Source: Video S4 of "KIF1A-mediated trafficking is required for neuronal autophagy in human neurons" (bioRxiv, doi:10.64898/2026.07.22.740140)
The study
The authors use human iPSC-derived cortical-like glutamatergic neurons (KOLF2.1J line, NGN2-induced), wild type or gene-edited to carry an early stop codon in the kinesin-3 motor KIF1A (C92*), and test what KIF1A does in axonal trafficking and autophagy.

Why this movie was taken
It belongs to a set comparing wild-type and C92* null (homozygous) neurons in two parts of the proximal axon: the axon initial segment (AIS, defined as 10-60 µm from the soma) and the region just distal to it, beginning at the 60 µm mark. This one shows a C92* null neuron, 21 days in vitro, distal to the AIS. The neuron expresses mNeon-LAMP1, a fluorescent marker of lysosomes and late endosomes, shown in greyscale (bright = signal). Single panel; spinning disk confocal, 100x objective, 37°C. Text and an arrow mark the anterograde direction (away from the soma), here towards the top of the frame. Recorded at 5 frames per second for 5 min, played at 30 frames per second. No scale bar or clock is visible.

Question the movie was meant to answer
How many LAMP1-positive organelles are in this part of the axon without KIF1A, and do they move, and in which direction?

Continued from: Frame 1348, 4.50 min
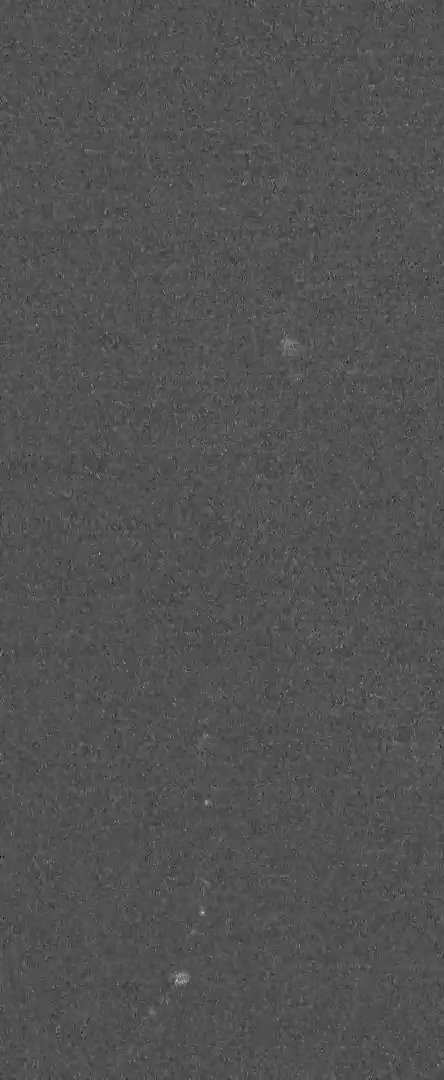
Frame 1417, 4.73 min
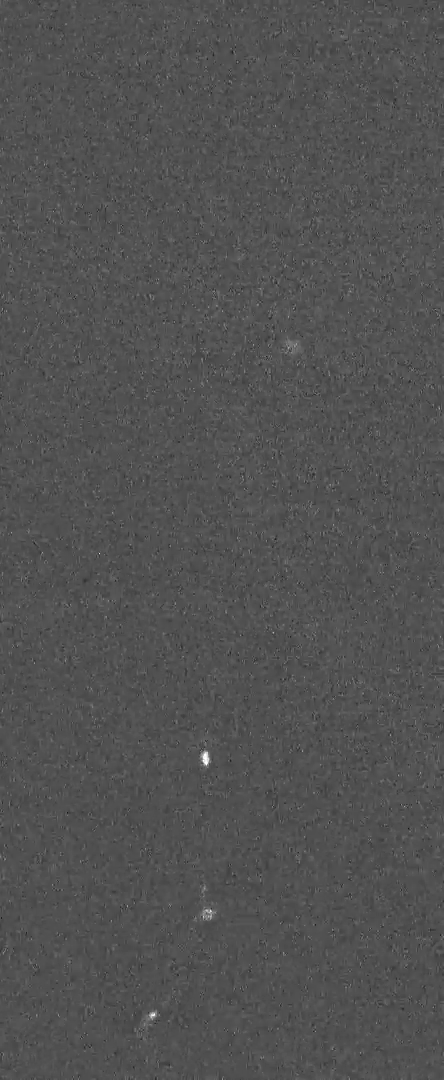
A bright, compact LAMP1 carrier makes the clearest sustained anterograde run so far. It appears near the soma end, passes the large organelle within about 2 seconds, and continues into the mid-axon gap over the next 5. Its unusual brightness makes it easy to follow through four successive positions, so outward transport clearly persists without KIF1A, probably driven by kinesin-1 or another kinesin-3. It stays separate from the large organelle, so this was passing, not fusion.

The large organelle also advances, slowly at first, then with a bigger step as the carrier passes, before stopping for the last 5 seconds. Shared motor activity or a physical push could explain that timing. It halts about where a small punctum stood at the start, which fits a local pausing site that the bright carrier nevertheless runs through.

A second bright punctum with a faint tail is now at the soma end, consistent with continuing supply. The mottled body remains anchored, though dim.

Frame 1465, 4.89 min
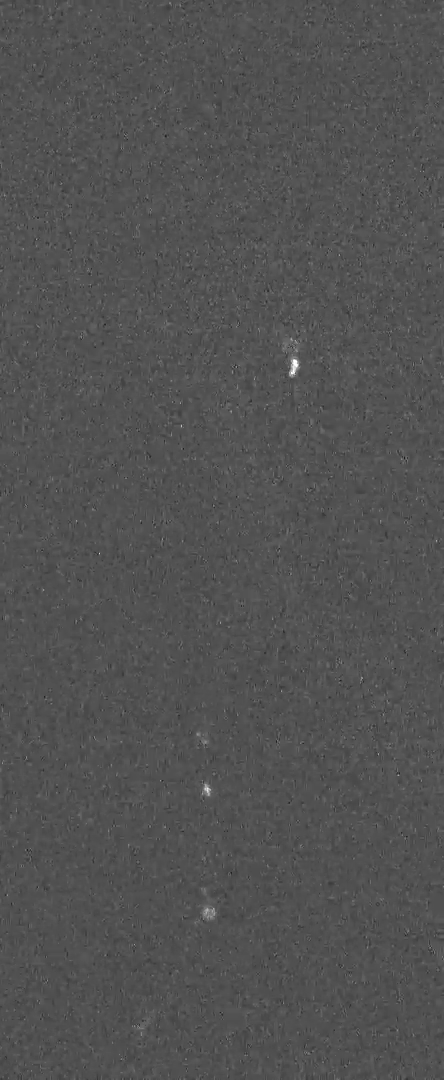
LAMP1 carriers keep passing outward without KIF1A. The bright carrier runs on past the dim round organelle for about 2.5 seconds at a nearly steady pace, then drops from view where the axon leaves focus. About 5 seconds later an equally bright punctum appears on the far side of that stretch and, within about 2 seconds, reaches the mottled body's soma-facing edge, where it looks elongated or doubled. The missing distance and time match the speed before and after, so this is very probably the same carrier, running without a long pause. It still lies beside the body, so this shows contact, not fusion.

The second punctum leaves the soma end and passes the large organelle, pauses just beyond it for a few seconds and moves on, ending well past the pausing site. It is probably driven, like the first, by kinesin-1 or another kinesin-3. The large organelle stays still, so a passing carrier need not drag or push it, weakening that idea.

No organelle, moving or parked, is seen in the out-of-focus stretch, so counts for this axon are minimums.

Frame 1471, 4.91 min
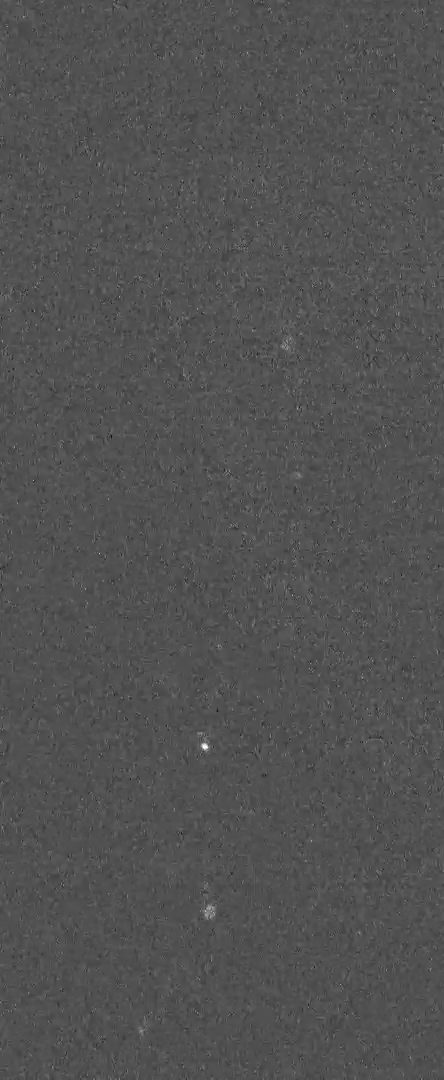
A bright LAMP1 carrier passes over the mottled body and apparently leaves it within about 1.2 seconds. It starts as an elongated or doubled form at the body's soma-facing edge, moves anterograde until it overlaps the body as one compact spot, then is gone. The body stays as dim as before, whereas fusion should have left the carrier's LAMP1 in its membrane, so a close pass is more likely. The carrier is not seen beyond the body, so its exit direction is unresolved; an onward run out of focus would fit. The faint spot on the soma side is the small organelle that has been parked there throughout, not the carrier.

In mid-axon, the second punctum also steps anterograde, a longer step then a shorter one, becoming compact and bright against the soma side of the dim round organelle. This supports continued outward transport without KIF1A, perhaps slowing beside stationary cargo. The large organelle nearer the soma stays put.

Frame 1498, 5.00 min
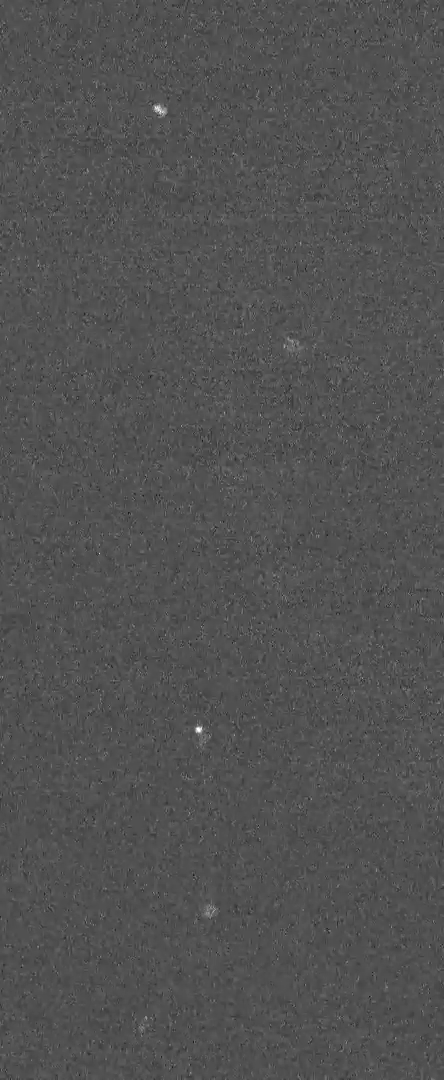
A bright LAMP1 carrier emerges beyond the mottled body and keeps moving anterograde, which probably resolves the exit direction left open in the last note. It comes into view, dim, a little over 1 second in, brightens as it makes a large outward step about 2 seconds later, then advances in shorter steps to the end. The dim-to-bright change fits an axon dipping out of focus just past the body, so the carrier was probably hidden there. Its alternating compact and elongated shape could be stretching under motor pull or motion blur. The mottled body neither moves nor brightens, again arguing against fusion.

The second punctum pauses for about 2 seconds against the soma side of the dim round organelle, takes one short anterograde step past it, then stops again, with the organelle's faint signal now on its soma side. Earlier carriers also halted beside this organelle, so it may mark a place where cargo is held. The large organelle stays put.

So without KIF1A, a few organelles remain parked while small carriers still make mostly outward runs, probably on kinesin-1 or another kinesin-3. Whether traffic is reduced needs the wild-type axon.

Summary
Axonal late endosomes and lysosomes are moved outward by kinesins and inward by dynein, and this traffic is thought to supply degradative capacity for autophagosomes. In this KIF1A-null axon, LAMP1 organelles were sparse and fell into two groups. A few stayed nearly in place: the large mottled body and the round organelle held position from 0.00 to 5.00 min, dimming as they did so. Small carriers were intermittently mobile. Before 0.9 min movement was mostly jiggling, reversals and a few short inward runs. From about 0.9 min roughly a dozen outward runs followed, the clearest at 0.98-1.00, 1.4-2.0, 2.5, 3.1, 3.6 and 4.6-5.0 min. From about 2.2 min LAMP1 membrane gathered at the soma end. A large organelle moved in near 3.15 min, waited, and advanced from about 4.3 min. Near 4.6 min a bright carrier entered and very probably ran the length of the axon, passing the mottled body at 4.9 min. Another motor, perhaps kinesin-1 or KIF1B, both linked to lysosome transport in other work [PMC7478246], must therefore support outward movement here. No fusion was demonstrated.

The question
Largely answered for this axon. About eight to twelve LAMP1 organelles were visible at most times, and five or six at 5.00 min. Counts are minimums: a mid-axon stretch lies out of focus, and bleaching hid dim organelles. They do move, mostly anterograde. Retrograde movement exists but is rarer and shorter: clear inward runs occurred near 0.3, 1.3, 2.2 and 4.35 min. In the companion wild-type recording of the same region, moving LAMP1 signal fills about three times more of the kymograph and is balanced slightly toward the soma, whereas here outward displacement exceeds inward about two- to threefold. So this pair suggests that traffic, especially long inward runs, is reduced without KIF1A, while anterograde movement persists. It is one axon per genotype, not matched for brightness or scale, so more neurons are needed.

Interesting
1. Inward runs are scarcer here than outward ones. In other neurons the returning organelles are generally larger and more degradative than the outgoing ones [PMC13734103]. Perhaps reduced outward supply leaves fewer to mature and come back; dynein recruitment could also be affected. The imbalance is measured, its cause is a guess. Counting inward and outward runs in many axons with a cathepsin-activity dye, and re-expressing KIF1A, would test this.

2. Carriers repeatedly stop beside the parked round organelle (about 1.3, 1.7, 4.3 and 4.9 min) and at one place nearer the soma, yet others pass. Microtubule ends, which make synaptic vesicle precursors pause [PMC7873188], actin patches or the stationary organelle itself could cause this. Confidence is moderate, because few carriers were tracked. Mapping pauses against EB3 and actin labels, then mildly disrupting actin, would test this.

3. The large organelle waits more than a minute, then advances in steps, while small carriers run past. Larger organelles may engage several opposing motors or meet more drag. Its movement is clear, but the cause is a guess. Tracking speed against size, with KIF5 or KIF1B depletion and dynein inhibition, would separate motor choice from drag.

